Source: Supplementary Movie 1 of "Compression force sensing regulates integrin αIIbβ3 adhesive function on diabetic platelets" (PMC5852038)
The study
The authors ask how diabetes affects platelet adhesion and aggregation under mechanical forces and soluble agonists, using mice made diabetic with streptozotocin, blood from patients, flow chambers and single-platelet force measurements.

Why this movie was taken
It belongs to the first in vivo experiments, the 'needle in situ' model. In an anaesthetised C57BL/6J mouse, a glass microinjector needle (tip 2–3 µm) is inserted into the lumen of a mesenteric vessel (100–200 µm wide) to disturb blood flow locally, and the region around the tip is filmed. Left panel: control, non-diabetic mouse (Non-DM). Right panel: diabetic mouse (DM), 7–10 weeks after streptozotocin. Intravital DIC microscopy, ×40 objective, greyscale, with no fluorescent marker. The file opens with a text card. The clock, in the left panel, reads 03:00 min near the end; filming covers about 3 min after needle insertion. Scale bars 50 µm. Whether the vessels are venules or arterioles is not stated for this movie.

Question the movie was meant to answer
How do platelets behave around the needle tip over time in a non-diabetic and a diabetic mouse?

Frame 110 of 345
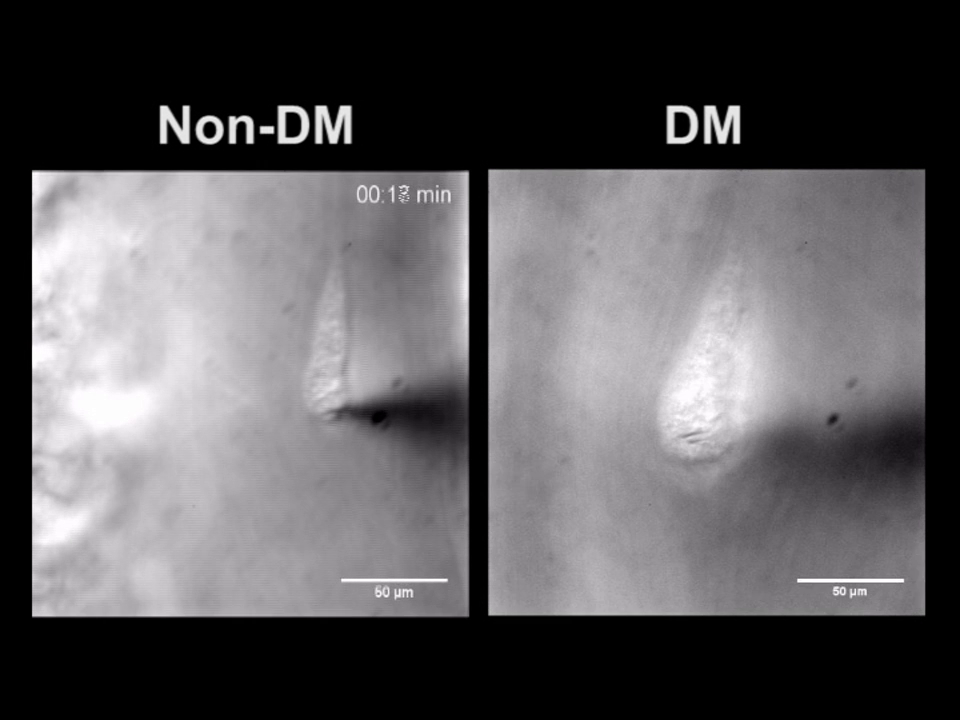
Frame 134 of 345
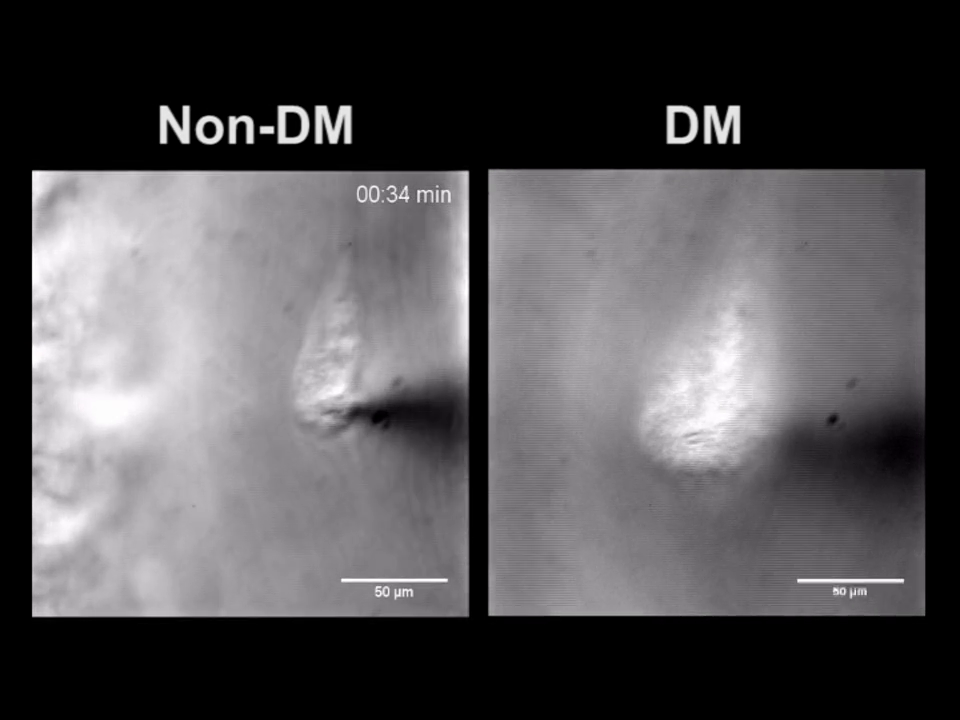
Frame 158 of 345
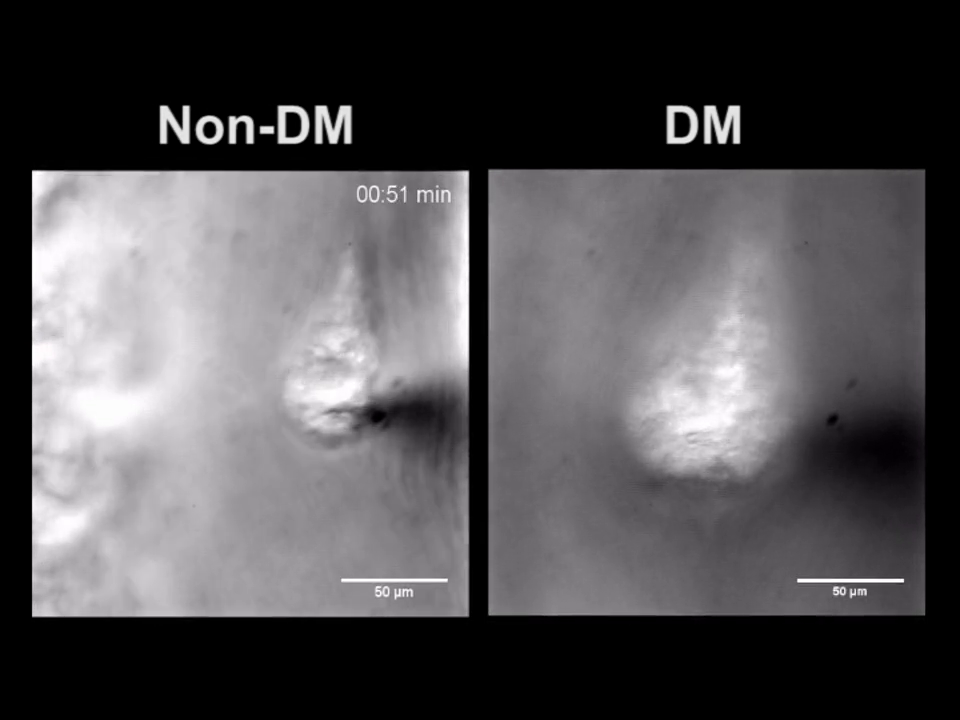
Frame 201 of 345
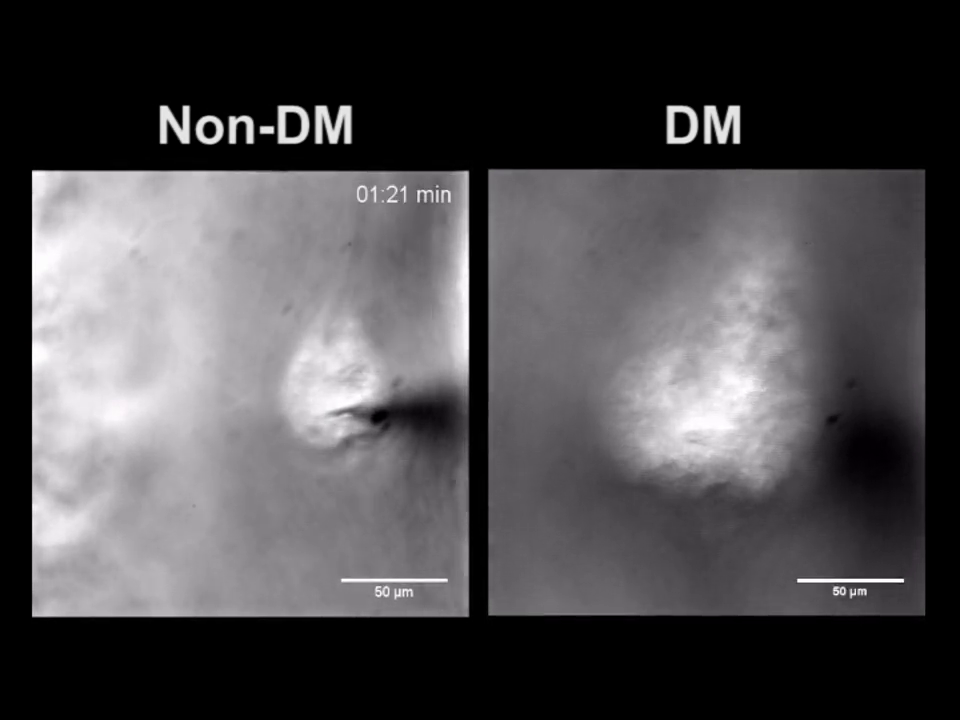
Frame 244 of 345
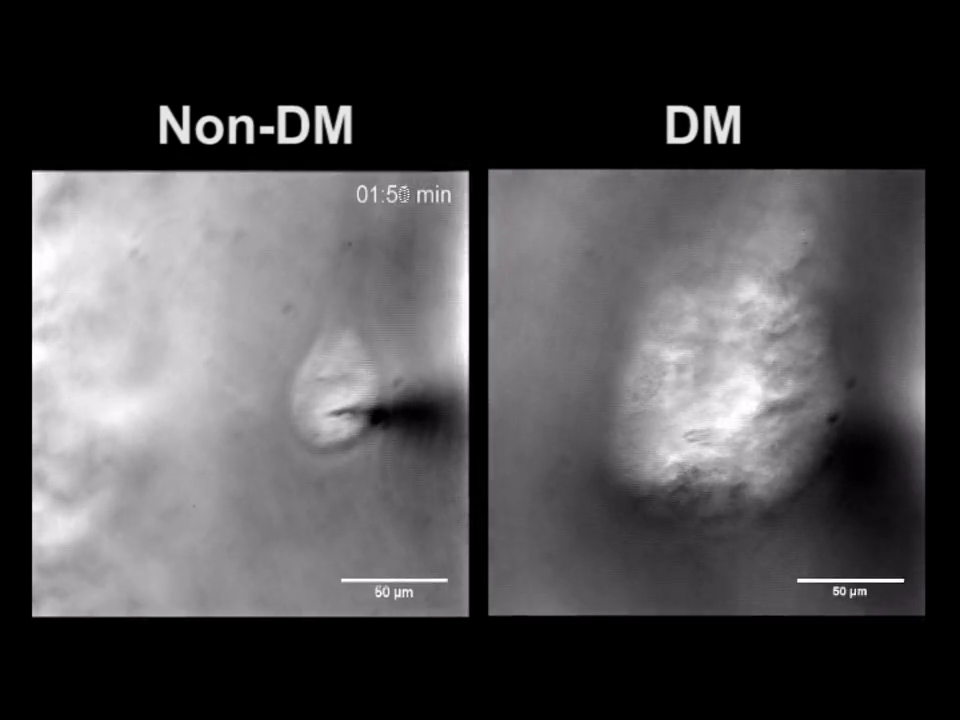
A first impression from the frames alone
In the control, inward pull fades before the strand is lost, then the texture reverses direction. Seen (notes): inward motion falls from about 0.4 µm/s to about 0.1 µm/s by around 01:04 while the tail lengthens to almost 100 µm. The strand vanishes at 01:05, and texture later slides downstream at about 0.3 µm/s. The diabetic aggregate keeps slow inward motion to the end. Inference: failing tension could be the cause of instability rather than its result, so the sign of internal motion may predict whether an aggregate is kept or lost. Retention, more than capture rate, separates these two mice.

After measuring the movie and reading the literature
Platelets in shrinking clumps slide back downstream
Platelets caught behind a needle tip first creep toward it and, in all three clumps that later shrank, then slid downstream, but one clump that was largely kept did the same, and the diabetic clump slowed just as much without being lost, so fading motion does not mark the clump that will fail.

When a needle tip disturbs flow in a mouse mesenteric vessel, platelets gather behind it. The first reader saw the control aggregate pull inward, weaken, lose its tail and run backwards, and suggested that failing tension causes the loss.

That cause is not supported. The diabetic aggregate slows on almost the same schedule (0.39 to 0.08 µm/s by 55 s) and is kept. The aspirin/clopidogrel aggregate slows and then reverses, yet loses only about a tenth of its area. Close to the needle, control motion is not weaker just before the strand goes: 0.20 against 0.13 µm/s earlier, though across a refocusing. No test of tension is possible in these movies, and only one clear detachment is available.

The motion itself is real in part. In the control, texture 20-35 µm from the needle goes from 0.33 µm/s inward to about 0.05 just before the loss, and is downstream later. The 90 µm tail disappears in one frame step while the body stays the same. The operator refocused on either side of that moment. Within single focal epochs the core reversal holds; the fade is weaker, with overlapping intervals.

Across two movies and six aggregates, lasting reversal occurs in 3 of 3 that shrink (control, TGX221, PI3Kβ-null) and in 1 of 2 readable ones that are kept. Still tissue shows no focus step in the TGX221 and knockout panels, where the same test detects both known steps in the control. My first draft relied on dark spots for this; they are most likely dust on the optics and I withdraw them.

One spatial feature remains. Far texture turns before near texture in 3 of 4 reversing aggregates (control, knockout, aspirin/clopidogrel); TGX221 is too small to test. Against it, the control's zero-crossings overlap, an earlier estimate for aspirin/clopidogrel was unordered, and later control epochs are inconsistent. Whether reversal leads or follows shrinkage is unsettled: it is close to the area peak, and may lead in the knockout's far part.

The best explanation is that flow slides weakly bound outer platelets off an aggregate that first gathered inward. This is inference: flow, force and single platelets were not measured, and contraction cannot be told from passive packing.

The source already reports unstable controls, outer-shell loss, and area curves for every condition. Its text as read does not report internal motion. Shell detachment, PI3Kβ-dependent stability, contraction and the drag-bond balance are in print. What is left is a modest new measurement, from one aggregate per condition. Several in-focus, labelled aggregates per group would decide the order.

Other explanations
1. Failing tension causes the loss (first reader), about 12%. Seen for: mid-body inward motion falls before the strand goes. Against: DM and aspirin/clopidogrel fall too and are largely kept; core motion does not fall before the loss. Not excluded: local failure at the distal junction. A lead of reversal over shrinkage is also not excluded: knockout far band crosses at 48 s within a 40-56 s area plateau, and aspirin/clopidogrel far band crosses (63 s) before its slow decline. Untested: myosin or tension; only one clear detachment exists.
2. Refocusing explains the sequence, about 10% for the control, less for TGX221. For: two real refocusings flank the loss. Against: core reversal within one epoch; no step in TGX221 or knockout tissue. Slow focus change is not fully excluded: needle-tip correlation drifts (0.74-0.96).
3. Early inward motion is passive (rearrangement into the wake, collisions) rather than contraction: cannot be separated here, about 40%; compatible with the best explanation.
4. Drift: under 3% in the control, tissue registers at (0,0) throughout. The aspirin/clopidogrel needle wobbles near frame 370; its reversal starts earlier.

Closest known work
Nearest: PMC5852038 (source, opened): same aggregates, outer-shell loss and area curves; no internal motion. PMC9604507 (opened): review, loose shell platelets detach from a packed core and PI3Kβ blockers reverse ADP aggregation; same explanation, no velocity field. PMC10275038 (opened): simulation in which thrombus motion is bond forces against drag and embolization follows bond stretching; occlusive stenosis, not in vivo. PMC6416331 (opened): myosin-driven force and compaction of aggregates in shear gradients; no reversal. PMC8745592 (opened): Syk inhibition disaggregates preformed thrombi in vitro, scored each 60 s. Left as new: a velocity measurement of inward-then-downstream motion in this model, with a tentative far-to-near order. Nesbitt 2009, Ono 2008 and Cosemans 2006 were seen only in reference lists, so novelty is limited by what was searched.

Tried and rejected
Withdrawn from my first draft: dark spots as focus markers in Movie 2. They sit at the same panel position in all four panels (x 245-253, y 179-181), so they are most likely dust on the optics and say nothing of focal plane; still tissue replaced them. Also withdrawn: 'reversal at or after the area peak' as a rule (see rival 1). Template matching was noisy. Single-column speeds differ in sign, so medians over 11-13 columns are used; they hide that spread (for example control 20-35 µm, frames 134-146: 4 of 13 columns negative). Area outlines leak onto the needle and are clipped in large aggregates. Vehicle texture was unreadable. A test of 'fade precedes each shedding' needs several detachments; there is one clear case, and the tail lost at frames 217-220 left a body already moving downstream.

